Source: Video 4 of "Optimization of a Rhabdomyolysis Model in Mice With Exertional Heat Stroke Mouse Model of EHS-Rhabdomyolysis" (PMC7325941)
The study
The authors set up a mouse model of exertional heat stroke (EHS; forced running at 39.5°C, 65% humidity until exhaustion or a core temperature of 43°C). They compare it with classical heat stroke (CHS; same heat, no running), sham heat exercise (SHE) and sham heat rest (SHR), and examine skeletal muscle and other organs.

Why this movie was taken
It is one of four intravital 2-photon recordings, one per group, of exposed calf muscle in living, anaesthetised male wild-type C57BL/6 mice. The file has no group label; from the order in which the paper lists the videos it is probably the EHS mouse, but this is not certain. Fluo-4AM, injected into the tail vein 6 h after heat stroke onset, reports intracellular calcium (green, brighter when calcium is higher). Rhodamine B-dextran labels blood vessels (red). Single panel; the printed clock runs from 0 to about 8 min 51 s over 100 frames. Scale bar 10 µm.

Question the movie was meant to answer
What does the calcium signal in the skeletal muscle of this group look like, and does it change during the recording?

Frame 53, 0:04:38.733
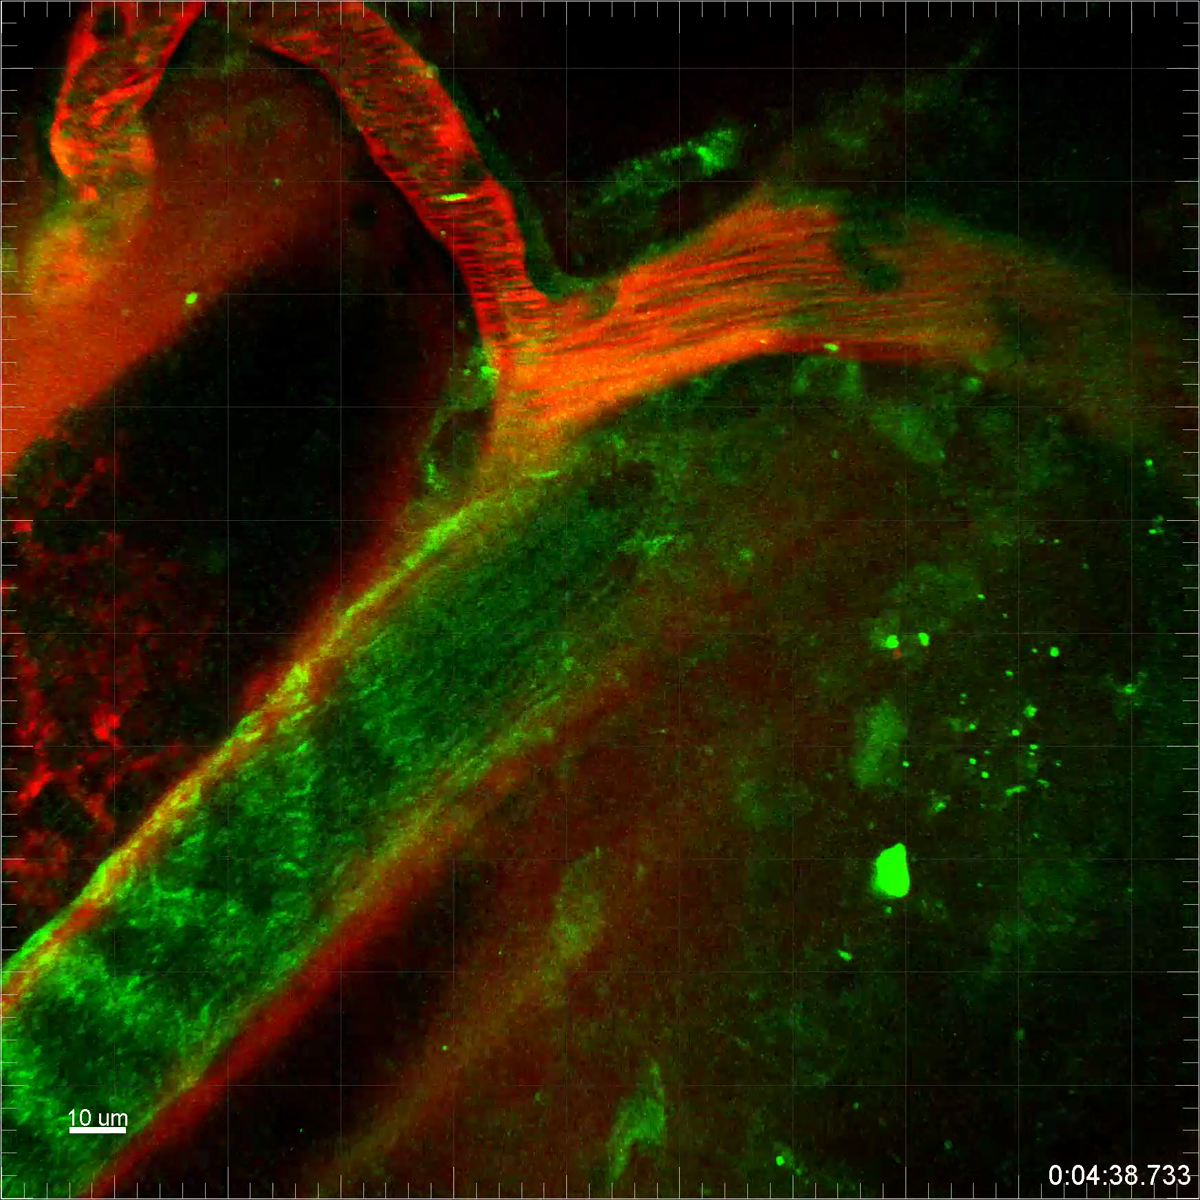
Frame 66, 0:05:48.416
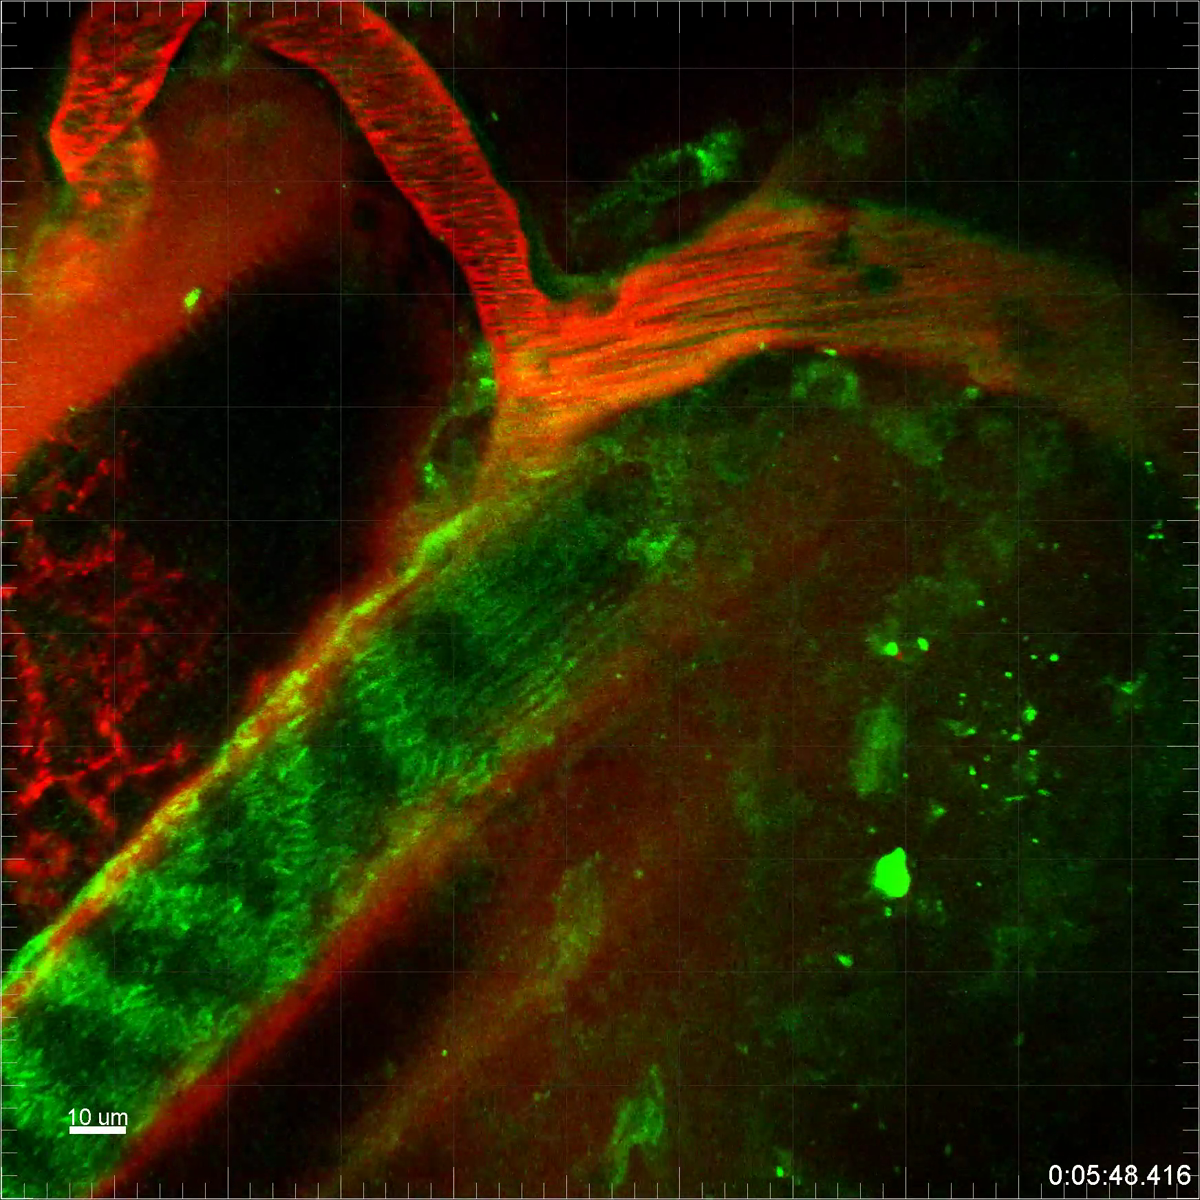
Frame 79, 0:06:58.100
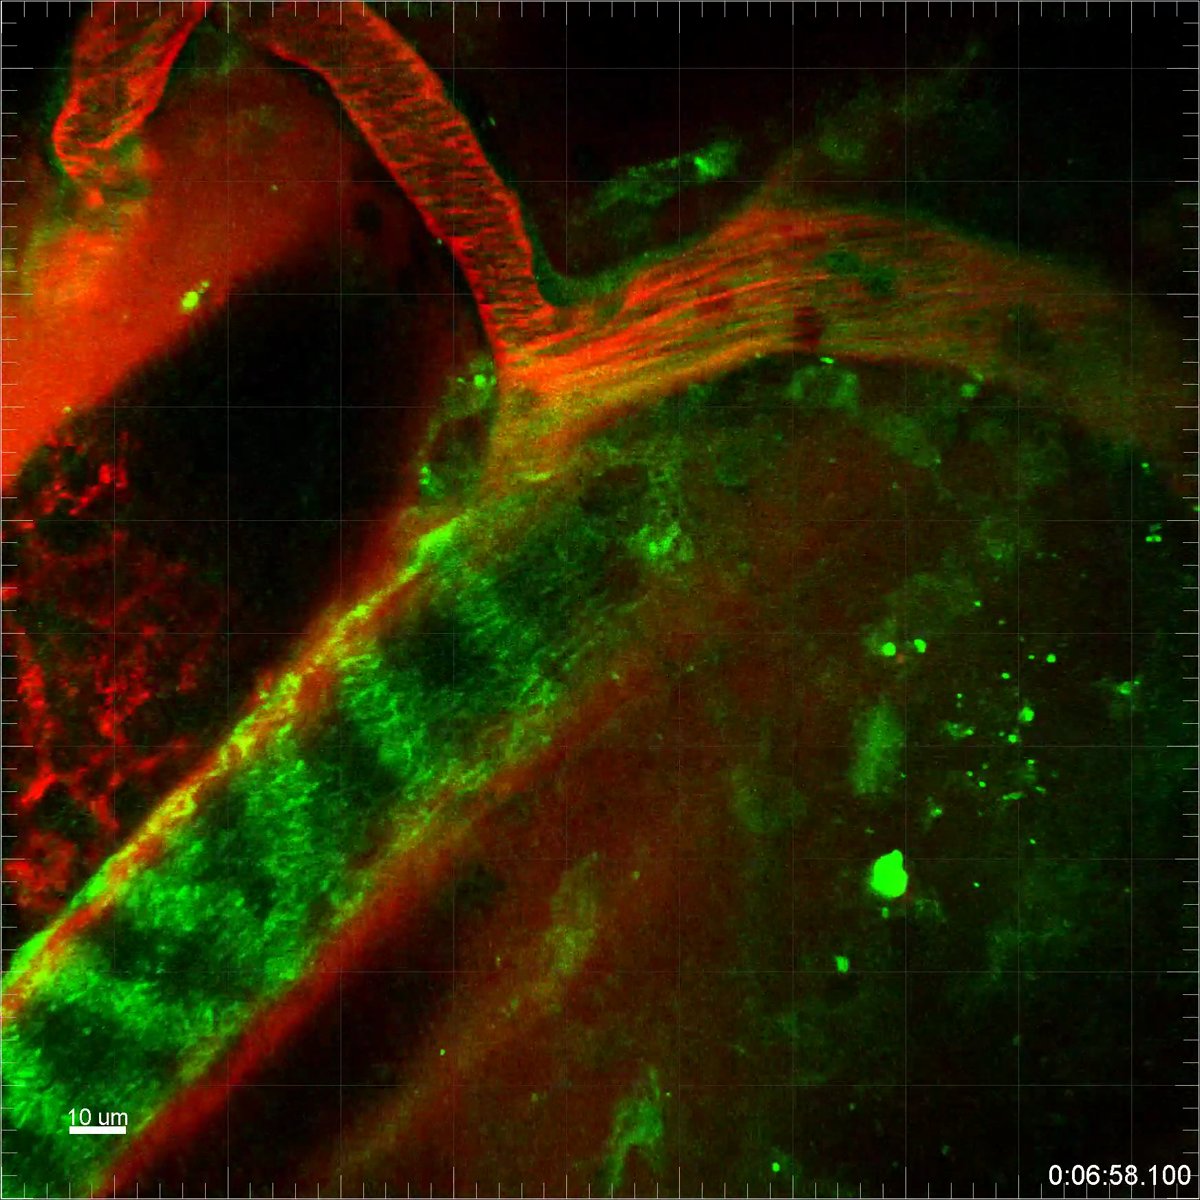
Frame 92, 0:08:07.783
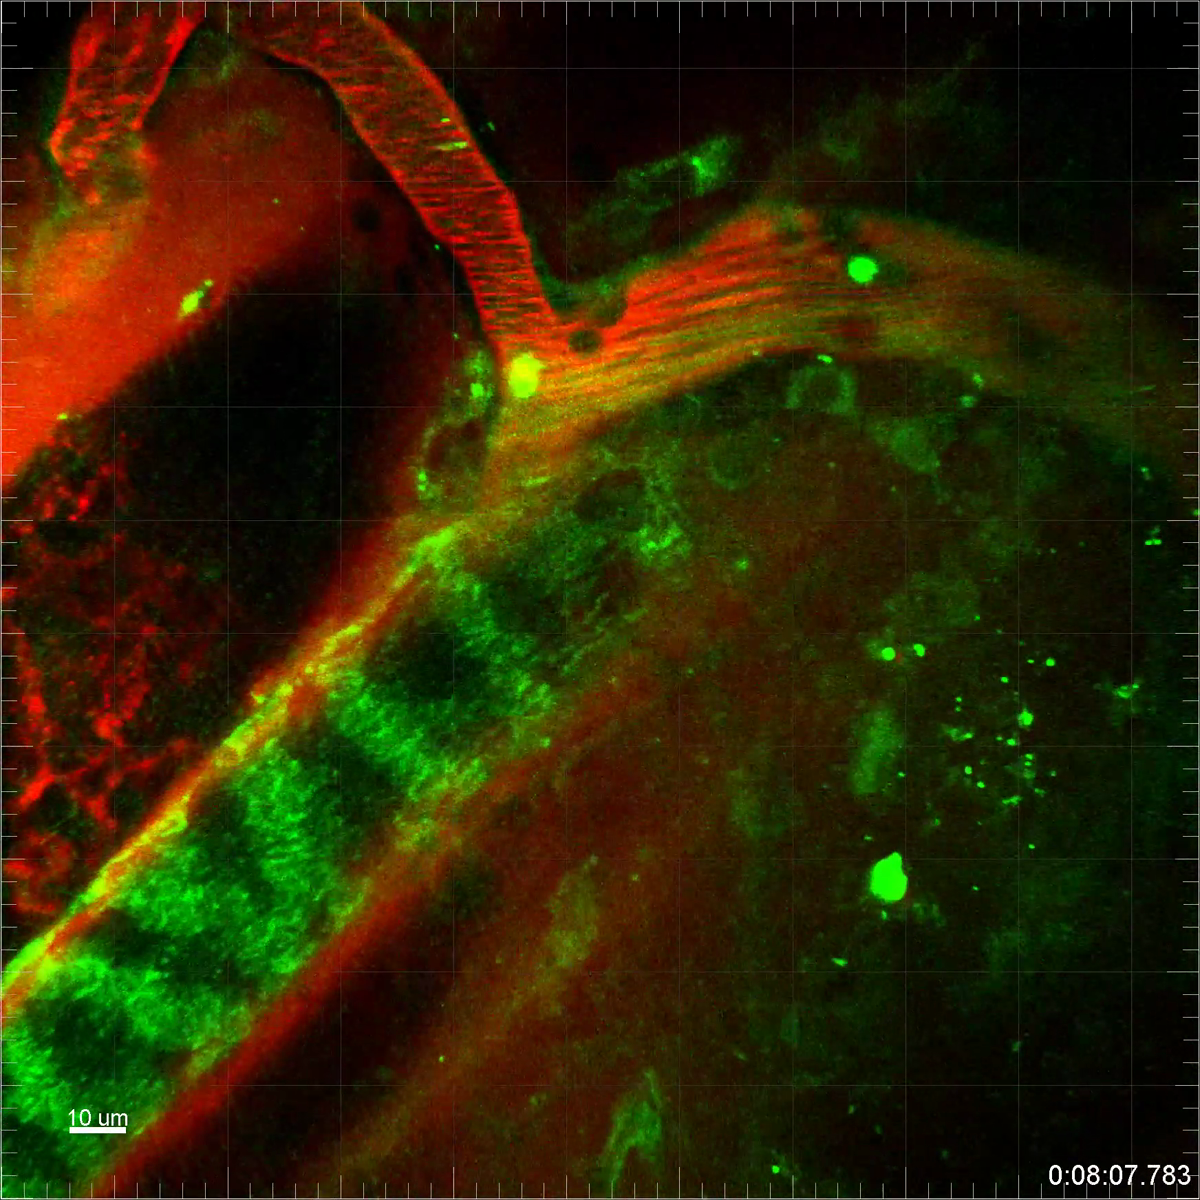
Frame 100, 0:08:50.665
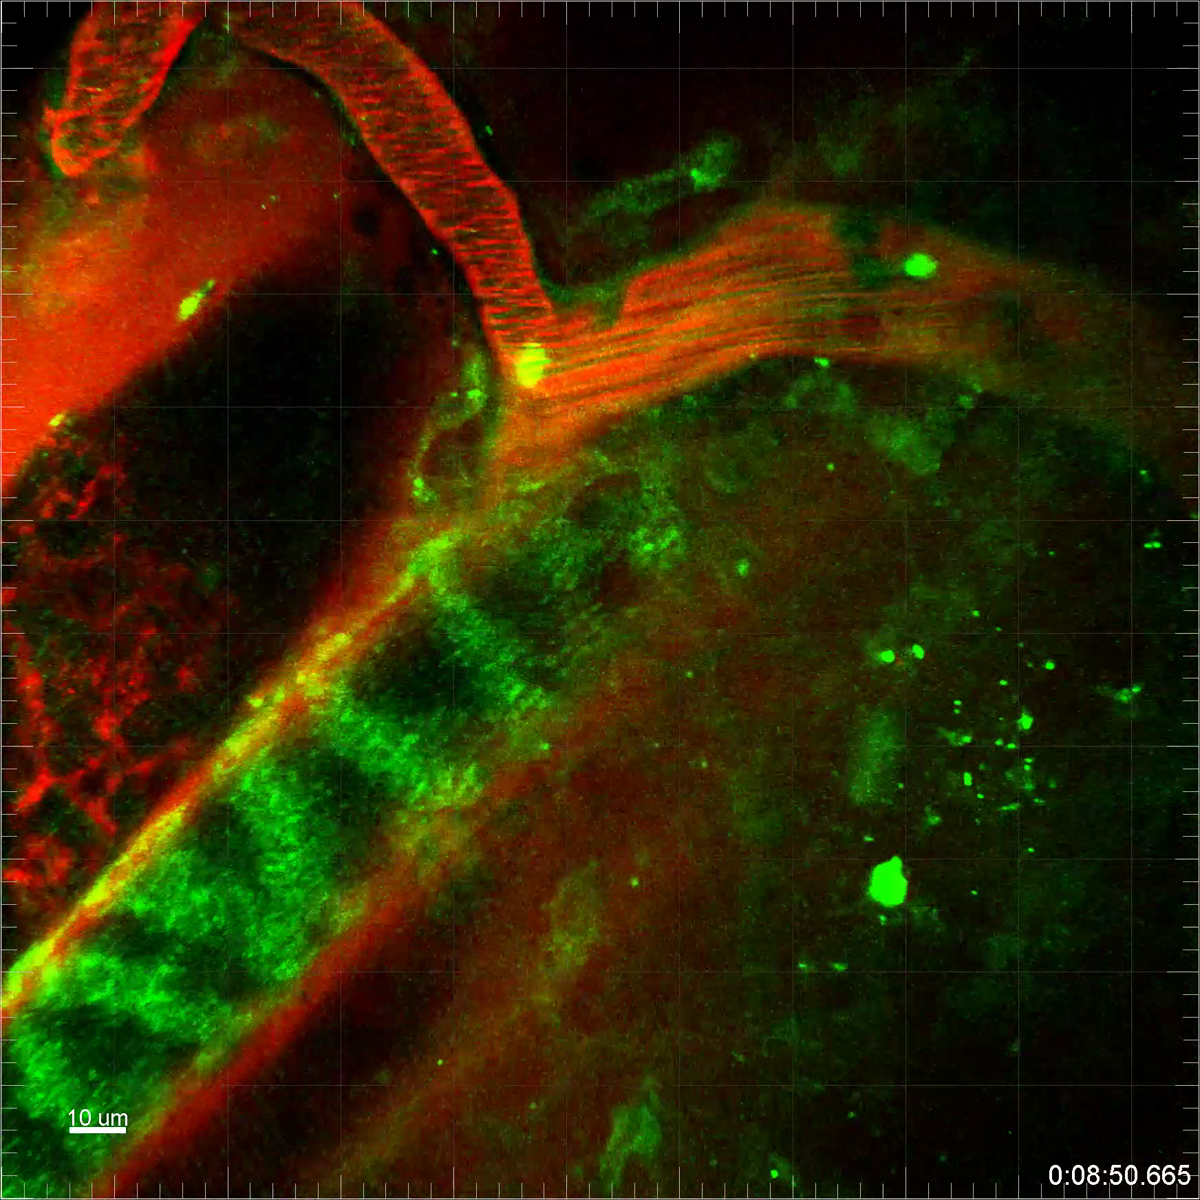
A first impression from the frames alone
A second Fluo-4 body appears and grows on the same border. The notes follow one growing body. A second faint punctum becomes visible on the same boundary in the second half and is clearly larger and brighter around frame 97. Two fixed bodies, minutes apart, on one toothed boundary suggest a property of that membrane rather than a chance cell. They could be calcium-loaded blebs or repair sites on an injured sarcolemma, debris taking up dye, or dye precipitating where leaked plasma meets the fibre.

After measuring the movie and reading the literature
Second bright speck grows beside leaking, injured muscle
In the calf muscle of one mouse with exertional heat stroke, a second small green-glowing body appears and grows over about three and a half minutes on the same tissue edge as an earlier one, beside a zone filling with blood-vessel dye, but the movie cannot say what either body is.

What these bodies are cannot be tested here: one focal plane, one intensity-only green dye, no marker, one EHS mouse.

The movie shows calf muscle six hours after exertional heat stroke; Figure 5A prints a flipped late frame of it. The observation holds. On the border of the orange strip, 2 of 2 bodies are new after local registration (start peaks 3–9, end peaks 104–107). The second is weak and intermittent before frame 60, then grows to about 4–6 µm² by the end, with area rising with time (rho 0.96 without keyframes). The first starts about 35–40 frames earlier, dips once, and reaches about 22 µm². The jump at frame 97 lasts one frame, probably a video keyframe, and is not growth. Whether the second body is fixed is unsettled: the tissue itself moves, and two local references leave about 2.4–3.8 µm unexplained but disagree with each other.

Around the bodies, dextran accumulates: strip red rises from 74 to 195 and meshwork red from 12 to 60 while vessel red changes little. I infer leaked plasma, though a permeable fibre filled with dextran would look the same.

My first draft said that similar puncta arise all over the field. A registration test overturned that: in the right-hand tissue there are 0 new and 0 lost puncta, and the apparent newcomers were existing spots that had drifted by about 14 px. The detector recovers only 26 of 60 planted spots, and the banding fibre could not be scored, so births elsewhere are not excluded. The first reader's idea of a property of this edge is thus neither refuted nor shown; two bodies are too few. The other three movies gave at most one new punctum each but are dimmer and lack such a strip.

Injured-cell fragments, blebs or debris loading with dye are my best reading (45%). A platelet or leukocyte aggregate is the main rival (28%): a body in the nearby vessel arrives in one step, unlike this one, and the lack of a red shadow is only weak evidence. Focus change (12%) is disfavoured by the stable border pattern (correlation 0.98), less firmly at the second body (0.86).

The passages read report only a strong fibre signal; Figure 5A shows the bodies unlabelled. Repair patches (PMC5031802), oncosis in heat-stroke muscle (PMC11936275) and muscle microthrombi (PMC10536739) are known. What remains is a modest lead. Deciding test: a z-stack time course with annexin V, a platelet marker and a calcium-insensitive green dye.

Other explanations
1. Platelet or leukocyte-derived aggregate in leaked plasma (about 28%). For: dextran is entering; a Fluo-4-positive body attaches in the nearby vessel at frame 88; platelet aggregates are known in damaged muscle (PMC10536739). Against: the vessel body arrives in one step (0 to 24 µm² between frames 87 and 88) and B2 does not; no clear red shadow late on (B2 core 179, ring 166; B1 158, 141), while a dark cell nearby has one (14 against 47). Counter to that: at frames 61–68 B2 is slightly below its ring (134, 138), and chroma subsampling makes small-object red unreliable.

2. Focus change bringing existing bodies into the plane (about 12%). For: tissue does move laterally by 2–3 µm, and edge contrast rises with time. Against: the toothed border by B1 keeps its pattern from start to end (correlation 0.98 after registration) and the right-hand field has 0 new and 0 lost puncta; B2 is narrow when first seen (4 px at frame 62, 8 px at 92). The 19-to-4 asymmetry used in my first draft is withdrawn. Not excluded for B2, where the mesh match is lower (0.86).

3. Dye precipitate (about 10%). Not testable without spectra. Green bleed-through into red is small (saturated right-hand body: red 28, ring 27).

4. Sarcolemmal repair cap specifically (about 3%): no marker.

Laser photodamage as trigger of any of these: untested; other movies ran 17.9 and 10.7 min without it, laser settings unknown.

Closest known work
Nearest overall: PMC7325941 (opened): same recording; the end-state is printed, the appearance and growth are not described.
PMC5031802 (opened): live zebrafish myofibres form a repair patch after a laser lesion and calcium transient; macrophages come in 50% of cases at about 16 min. Same: local bodies at injured muscle membrane. Differs: marked proteins, defined lesion, rapid patch.
PMC11936275 (opened): oncosis and cell swelling in exertional-heat-stroke muscle; blebbing is named as a general feature of oncosis. Fixed tissue and cultured cells, no live growth.
PMC10536739 (opened): microthrombi in toxin-damaged muscle, fixed sections on days 5 and 10.
PMC11398502 (opened): microvesicles shed at membrane-damage sites, in culture, within minutes.
What is left as new: only the live minute-scale growth of two unidentified Fluo-4-positive bodies beside a dextran-filling zone in heat-stroke muscle; searches show no such report among titles and abstracts.
Correction: my first draft named two other PMC ids (PMC5178567, PMC5958029) that I had neither opened nor checked; they are removed.

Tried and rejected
My own claim that new puncta arise across the field: withdrawn after registration (0 of 6 right-hand candidates upheld by the registered detector); the rising traces in a check were taken at fixed positions in moving tissue. 19-to-4 asymmetry as evidence against focus drift: withdrawn. Mesh shift under 0.5 px: withdrawn, printed grid bias. Frame 97 as sudden growth: rejected. First loose puncta count: discarded for unequal thresholds and grid lines. Whole-right-field phase correlation: unstable. First planted-spot control failed with an error and was rerun (26 of 60 at each of three sizes). Green bleed-through as cause of yellow colour: unlikely. B3, a faint spot in the strip that comes and goes, was not pursued.

